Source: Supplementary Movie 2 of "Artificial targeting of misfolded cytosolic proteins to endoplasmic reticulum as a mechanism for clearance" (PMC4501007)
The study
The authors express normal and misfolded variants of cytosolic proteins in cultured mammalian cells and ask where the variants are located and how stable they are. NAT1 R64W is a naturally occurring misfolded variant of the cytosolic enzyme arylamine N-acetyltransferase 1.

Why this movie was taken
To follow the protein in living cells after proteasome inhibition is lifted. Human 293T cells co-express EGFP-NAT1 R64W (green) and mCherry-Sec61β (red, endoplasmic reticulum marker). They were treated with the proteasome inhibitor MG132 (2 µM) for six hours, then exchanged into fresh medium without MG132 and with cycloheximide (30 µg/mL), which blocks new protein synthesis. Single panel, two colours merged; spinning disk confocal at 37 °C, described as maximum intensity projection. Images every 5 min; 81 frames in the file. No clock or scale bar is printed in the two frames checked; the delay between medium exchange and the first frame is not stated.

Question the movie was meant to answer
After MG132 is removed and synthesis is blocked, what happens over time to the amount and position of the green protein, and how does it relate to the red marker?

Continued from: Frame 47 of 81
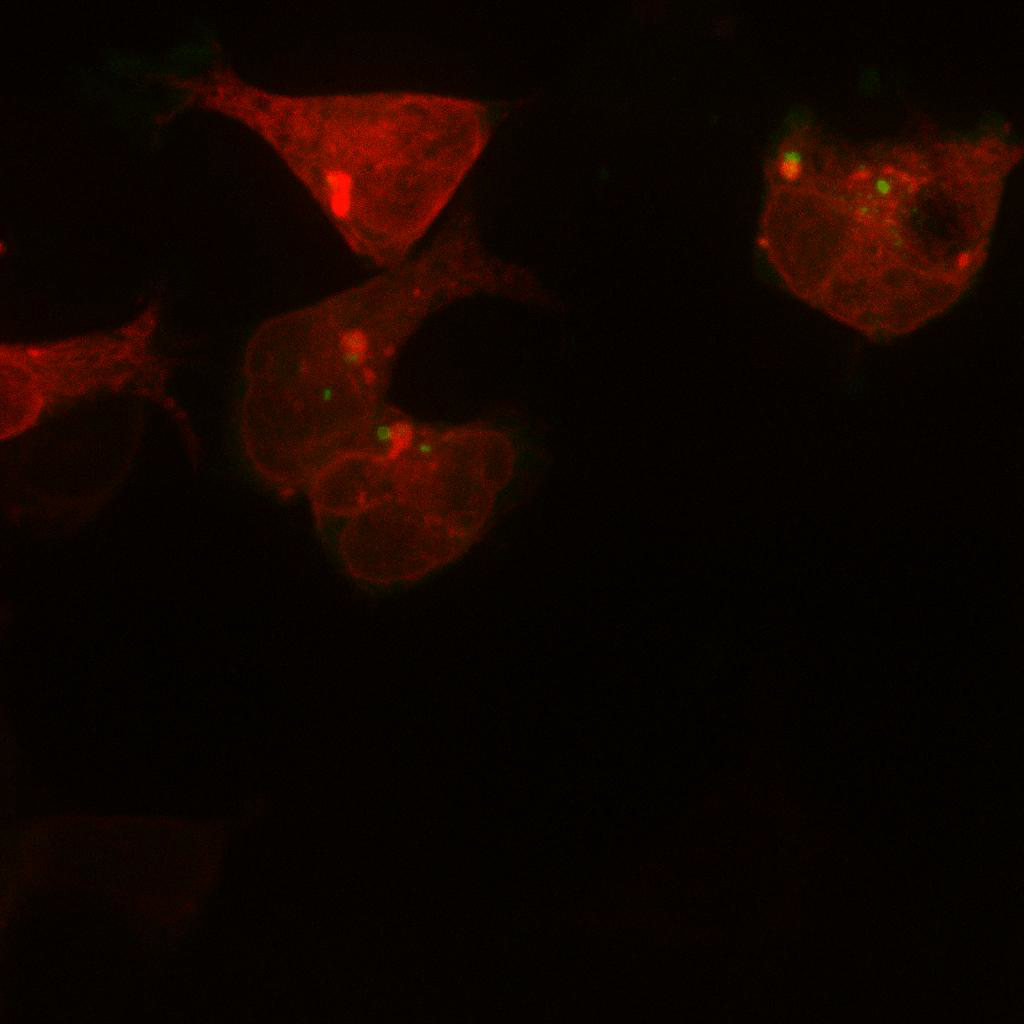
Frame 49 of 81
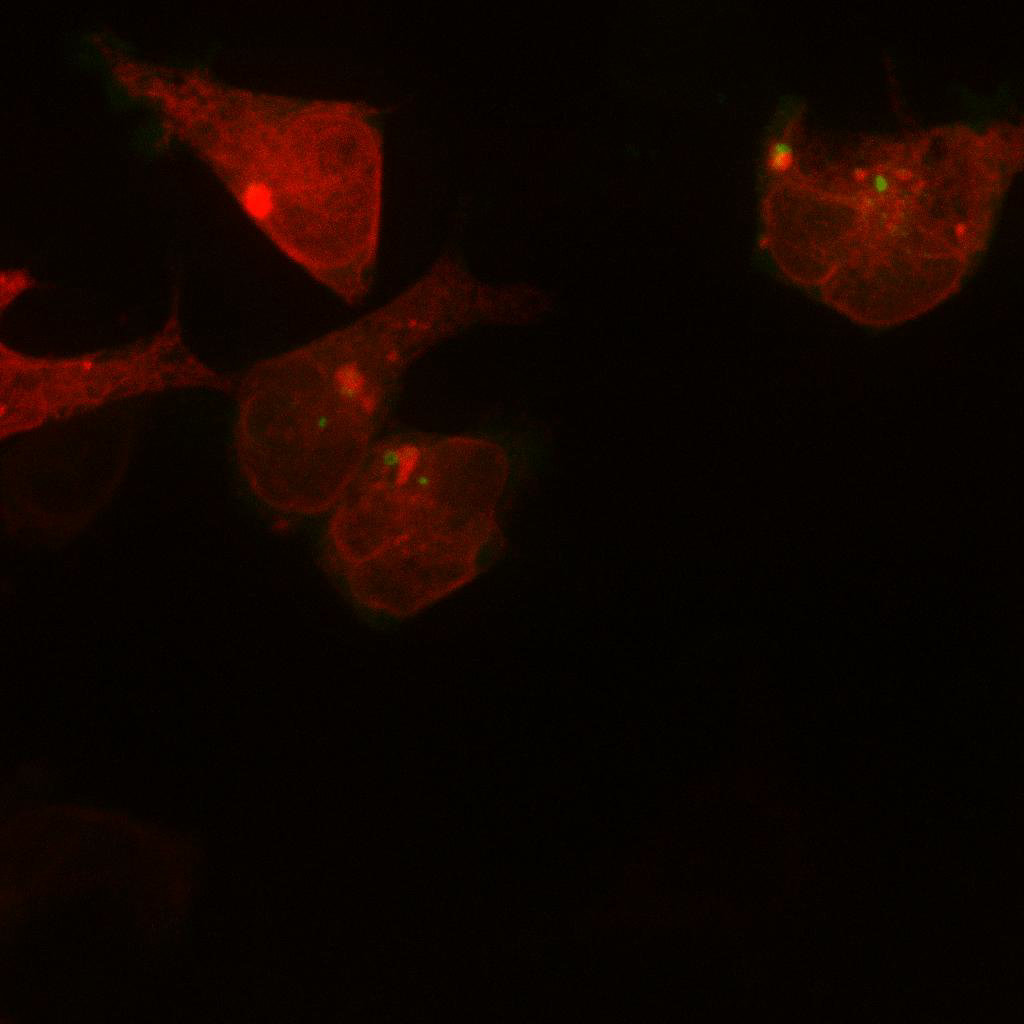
By about 240 minutes the cells continue to draw down EGFP-NAT1 R64W: the compact inclusions lose about another eighth in ten minutes, mostly in the pair, and no diffuse pool grows. What remains, under a quarter of the starting store, is still being processed rather than held back.

Contacts with the ER marker again survive movement. The lower cell of the pair keeps its small ring-like inclusion against a Sec61β patch that lengthens, while the isolated cell's inclusion still caps its patch. In the brightest Sec61β cell, the joined patches round into one body as the cell glides sideways past the upper cell and breaks contact with it. Such rounding suggests deformable material or fusion, although a change of viewing angle could contribute.

The isolated cell's marker-free region largely closes within five to ten minutes, which favours a transient vacuole or thinned cytoplasm over lasting damage. The upper cell's nucleus becomes rounder as the pair overlaps less, with its small inclusion still over it, and the left neighbour extends a process to reach this cell.

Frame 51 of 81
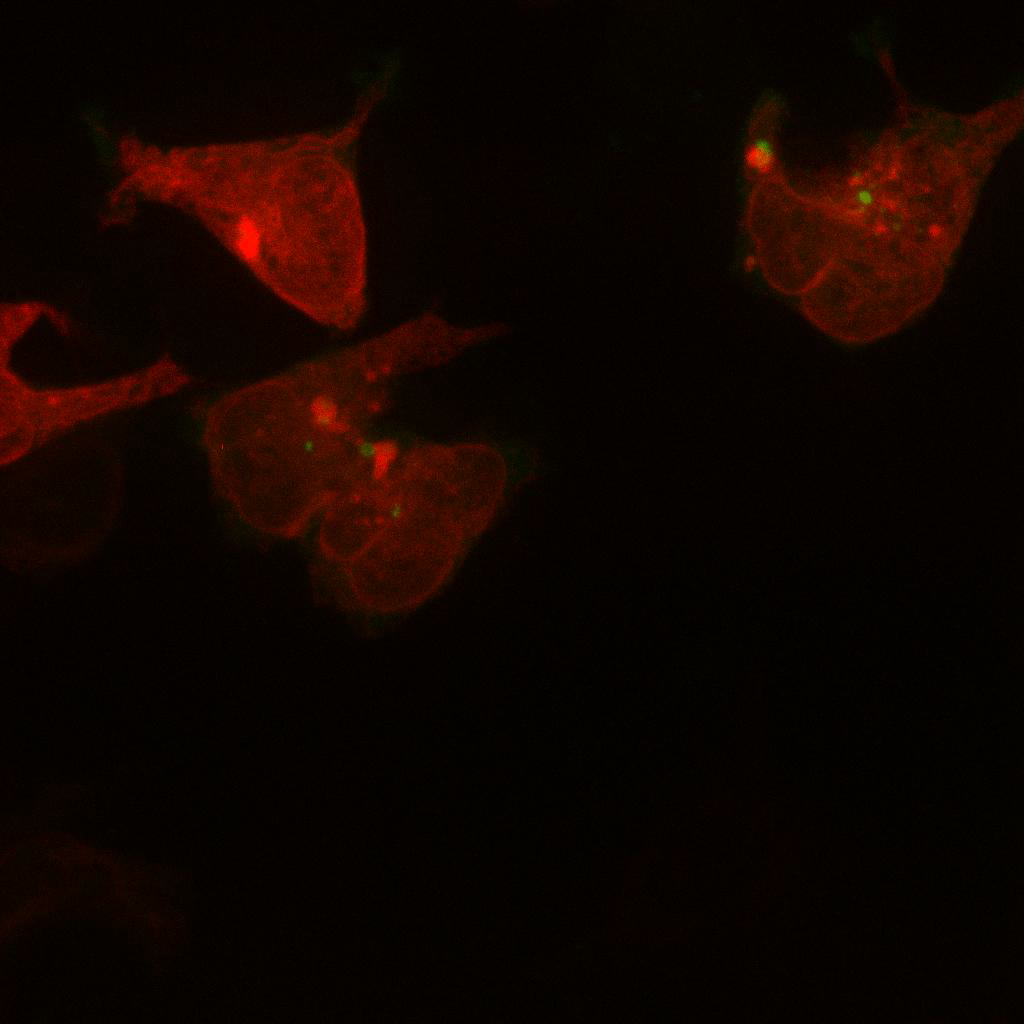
By about 250 minutes the cells are still retaining compact EGFP-NAT1 R64W, with no growing diffuse pool, so slow processing remains the best reading. The lower cell of the pair now handles its two inclusions differently. The ring-like one stays against its Sec61β patch, while the smaller companion moves away within five minutes toward the junction of the nuclear lobes and dims. Its dimming could be partial clearance, but a change in depth or shape would look the same. Contact with the marker is therefore selective, even within one cell.

The isolated cell's inclusion shifts around its patch without leaving it, and its central inclusion persists among scattered Sec61β puncta.

In the brightest Sec61β cell, the rounded marker body becomes elongated again as the cell extends a new process. This weakens my suggestion that its rounding meant fusion; deformation by the moving cell or a changed viewing angle may suffice. The left neighbour's process withdraws, so its contact with the upper cell was brief.

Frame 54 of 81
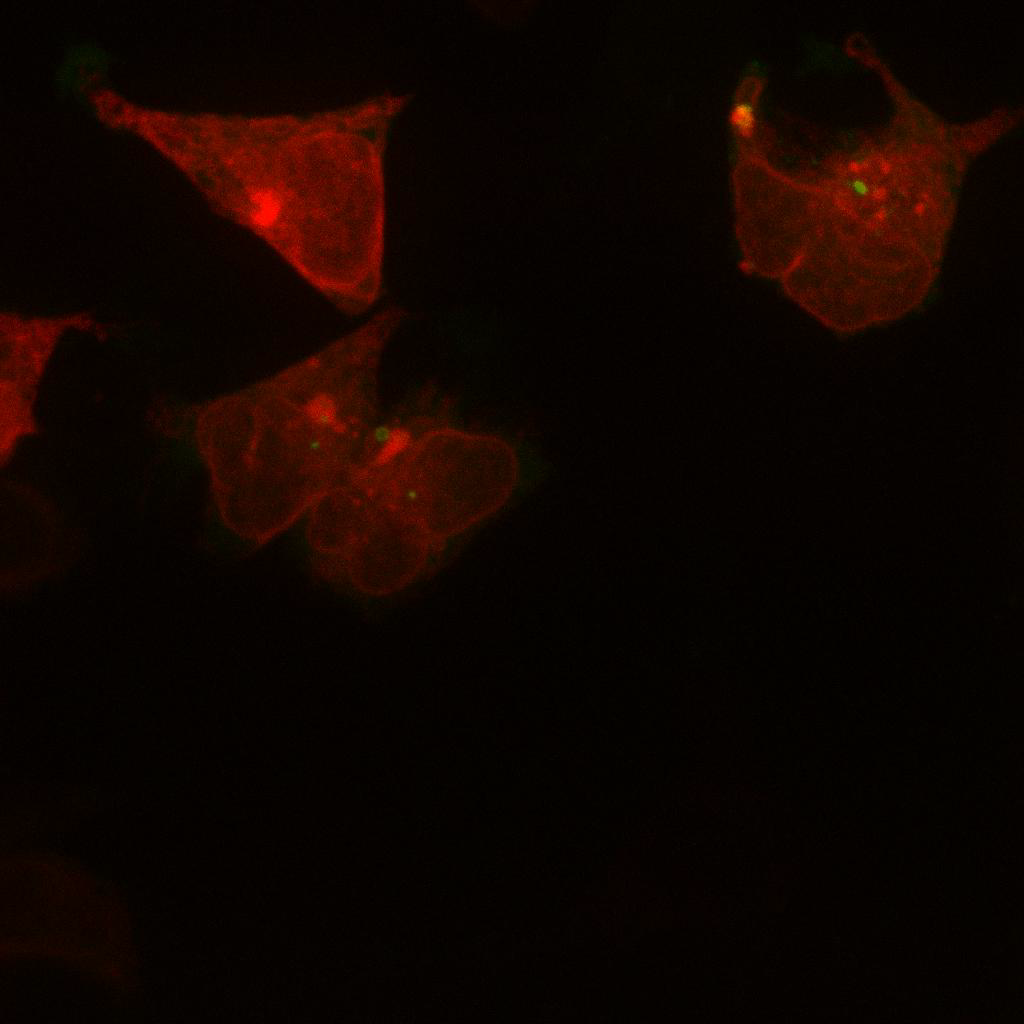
By about 265 minutes the cells still retain a small residue of EGFP-NAT1 R64W, with no build-up of a diffuse pool, so slow processing remains the best reading. In the lower cell of the pair, the larger inclusion resolves into a clear ring around a dark centre beside the end of its Sec61β patch. A shell around an unlabelled core, perhaps a vesicle or denser material, is plausible, though its identity is unknown. The companion becomes a compact dot in the cytoplasm between nuclear lobes, so its earlier dimming was not complete clearance.

In the isolated cell, the inclusion shifts from beside its patch to overlapping it as both move along a narrow process. This fits a shared attachment, but projection could create the overlap.

The brightest Sec61β cell compacts its marker body against the nucleus with no distinct EGFP left, again suggesting that the ER material outlasts the client. Meanwhile the left neighbour withdraws its process, and the upper cell's nucleus develops a fold.

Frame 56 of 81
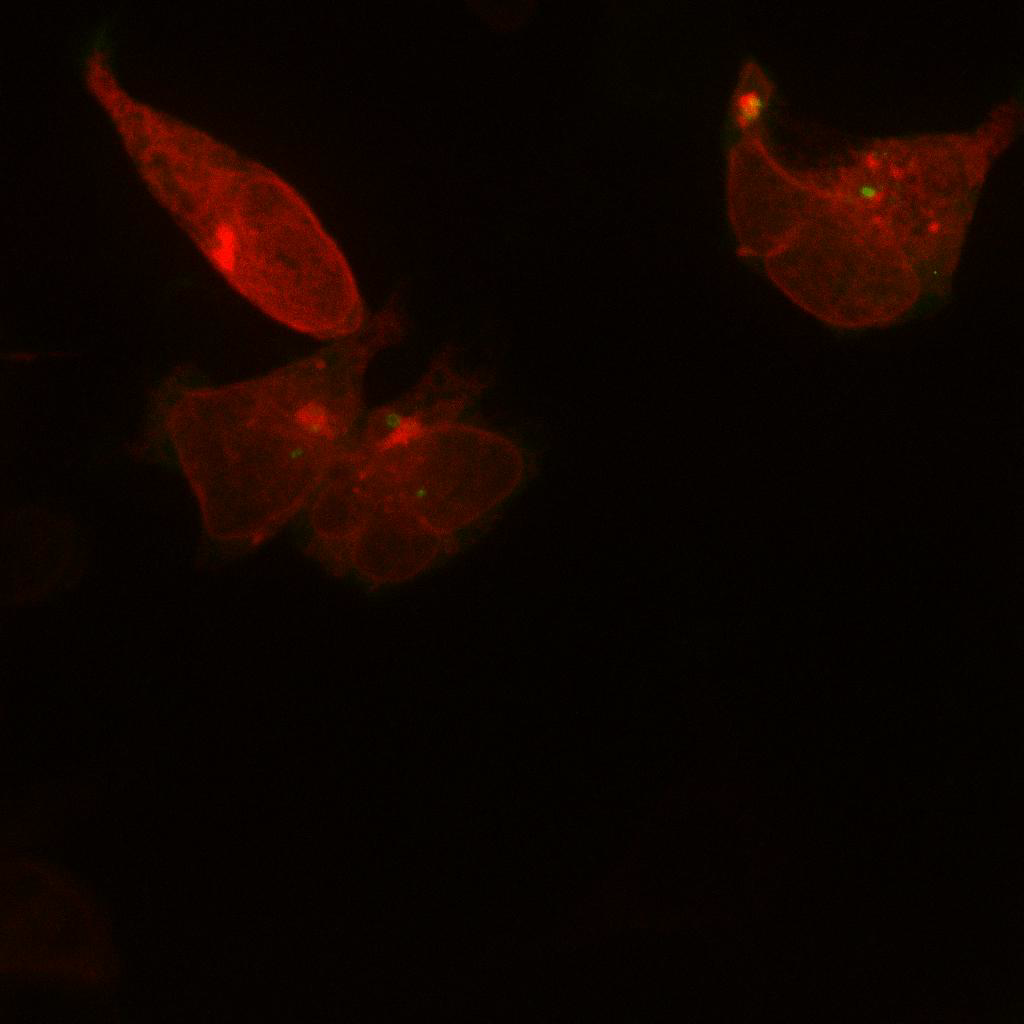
By about 275 minutes the cells hold a small residue of EGFP-NAT1 R64W, about a sixth of the starting store and roughly a tenth less than ten minutes ago, most of it now in the isolated cell. No diffuse pool grows, while cell shapes change quickly. The brightest Sec61β cell loses a corner and becomes a spindle within five minutes, probably by releasing an adhesion under tension. Its nucleus lengthens with it and its marker body then stretches along the nuclear side, supporting mechanical deformation of this ER material.

The remaining contacts withstand such reshaping. The isolated cell pulls in one process within five minutes, yet its inclusion and patch stay together in another, with EGFP still concentrated on part of the patch. In the lower cell of the pair, the ring keeps its place at the patch as a broad process spreads nearby.

The upper cell's nuclear fold smooths out, but its small inclusion remains over the nuclear margin, turning and lengthening. That again argues against the fold holding it there. The left neighbour sends out a thin process, then its body withdraws from view.

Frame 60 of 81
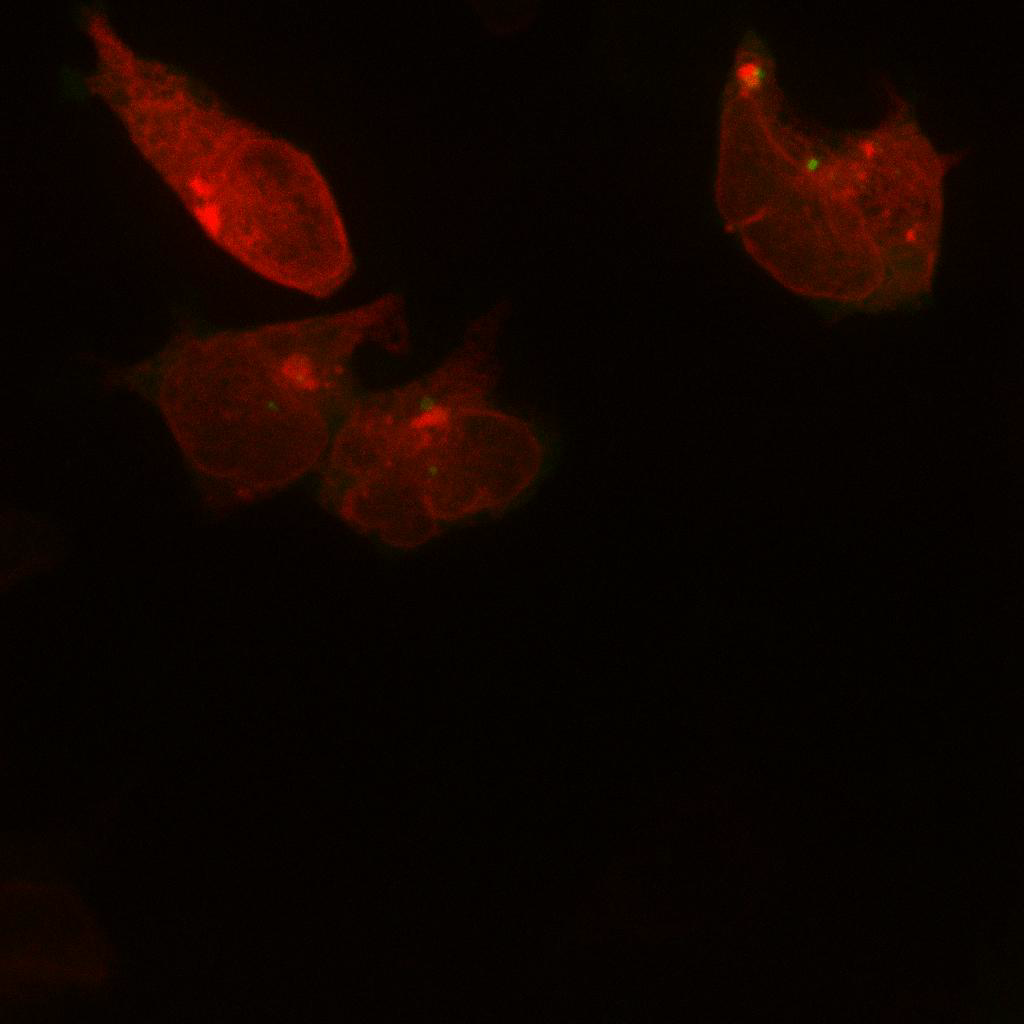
By about 295 minutes the cells have lost about another third of their residue of EGFP-NAT1 R64W in 20 minutes, leaving about a tenth of the starting store. Both inclusions in the lower cell of the pair and the small one in the upper cell grow fainter without a brighter diffuse pool. Some loss may be bleaching or focus, because the marker also dims slightly in places, but far less.

The ER marker again outlasts the client. The lower cell's fading ring keeps its place beside a still-bright Sec61β patch, and the isolated cell's paired inclusion weakens relative to its patch. That cell's central inclusion shrinks by a similar fraction, although what remains is compact and still bright. It shifts within five minutes from among Sec61β puncta to the nuclear margin, then mostly follows the cell. Motor transport or cytoplasmic flow could produce such a step.

In the brightest Sec61β cell, the elongated marker body resolves into two adjoining pieces, further weakening the fusion idea. The upper cell's nucleus rounds up, while the isolated cell withdraws its far process within five minutes.

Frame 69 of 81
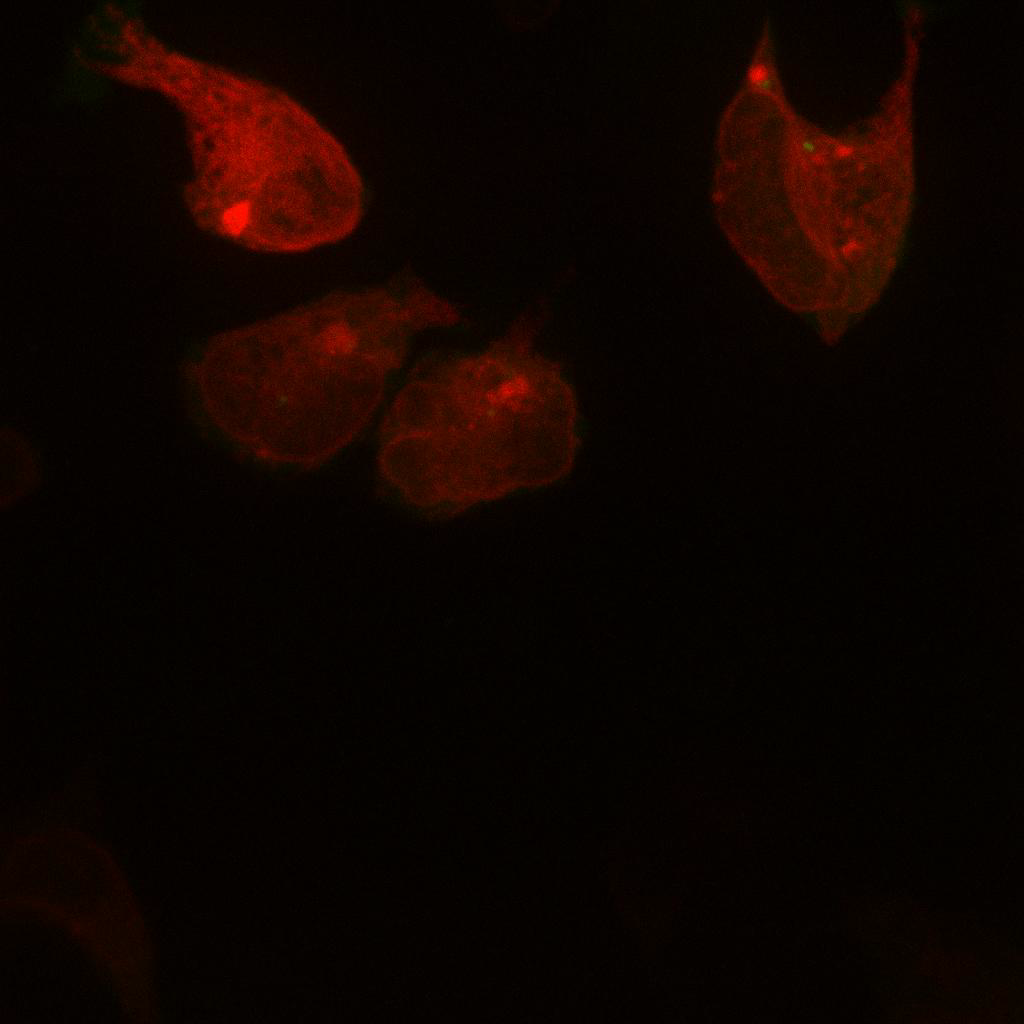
By about 340 minutes the cells have drawn their stored EGFP-NAT1 R64W down to traces, about 3% of the starting inclusion signal. In the lower cell of the pair, the ring beside the Sec61β patch fades until it is barely detectable, while the patch persists. The isolated cell's paired inclusion leaves only a weak EGFP edge on its marker body, and its central inclusion declines alongside it, looking brighter mainly because it stays compact. With no diffuse pool building up, degradation remains the likeliest main cause, with bleaching or focus adding to the loss. The upper cell's small inclusion survives faintly over the nucleus.

The brightest Sec61β cell withdraws its long process within five minutes, rounds up, then extends a new one. Its marker body passes through a ring-like form, becomes indistinct and reappears compact within minutes, too fast for loss and rebuilding, so reorientation or a depth change is likelier. The pair also separates, and the isolated cell grows a long process, so cells remain motile as the client disappears.

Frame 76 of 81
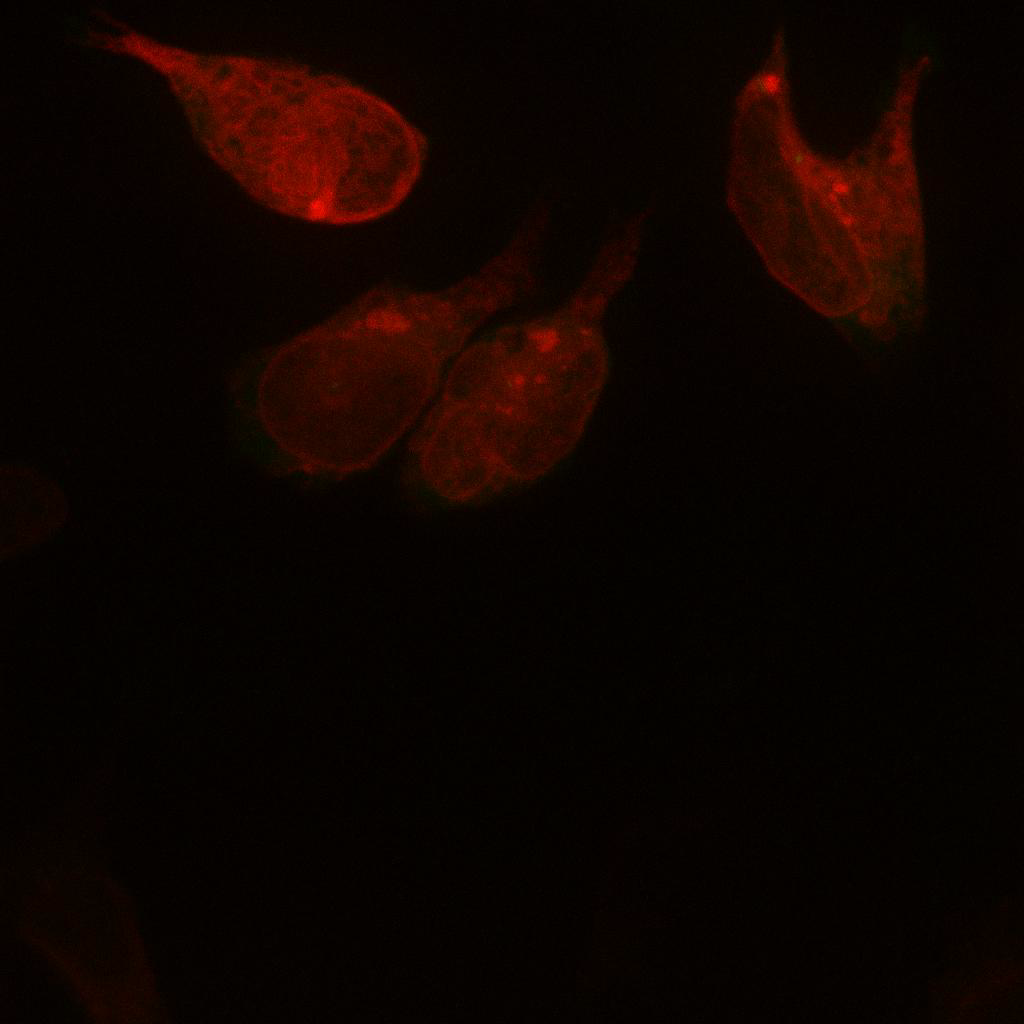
By about 375 minutes the cells have nearly emptied their visible stores of EGFP-NAT1 R64W, with less than 1% of the starting inclusion signal left. The isolated cell keeps the most: a shrunken speck where its central inclusion was, and a weaker one at the edge of its paired Sec61β body. Fainter specks remain over the upper cell's nucleus and in the lower cell. The diffuse pool keeps declining, so degradation remains the likeliest cause, though bleaching may hide the last traces.

The Sec61β patches persist in all four cells, so losing the client does not require dismantling this ER material. In the lower cell, marker puncta become separated from the main patch and spread toward the nuclear cleft, perhaps by fragmentation or transport. The brightest Sec61β cell's body shrinks abruptly in the last five minutes as the cell shifts, which suggests reorientation or a depth change more than turnover.

The pair extends parallel processes and presses together again, while the upper cell's nucleus briefly becomes lobed, then rounds up, so these cells remain mechanically active.

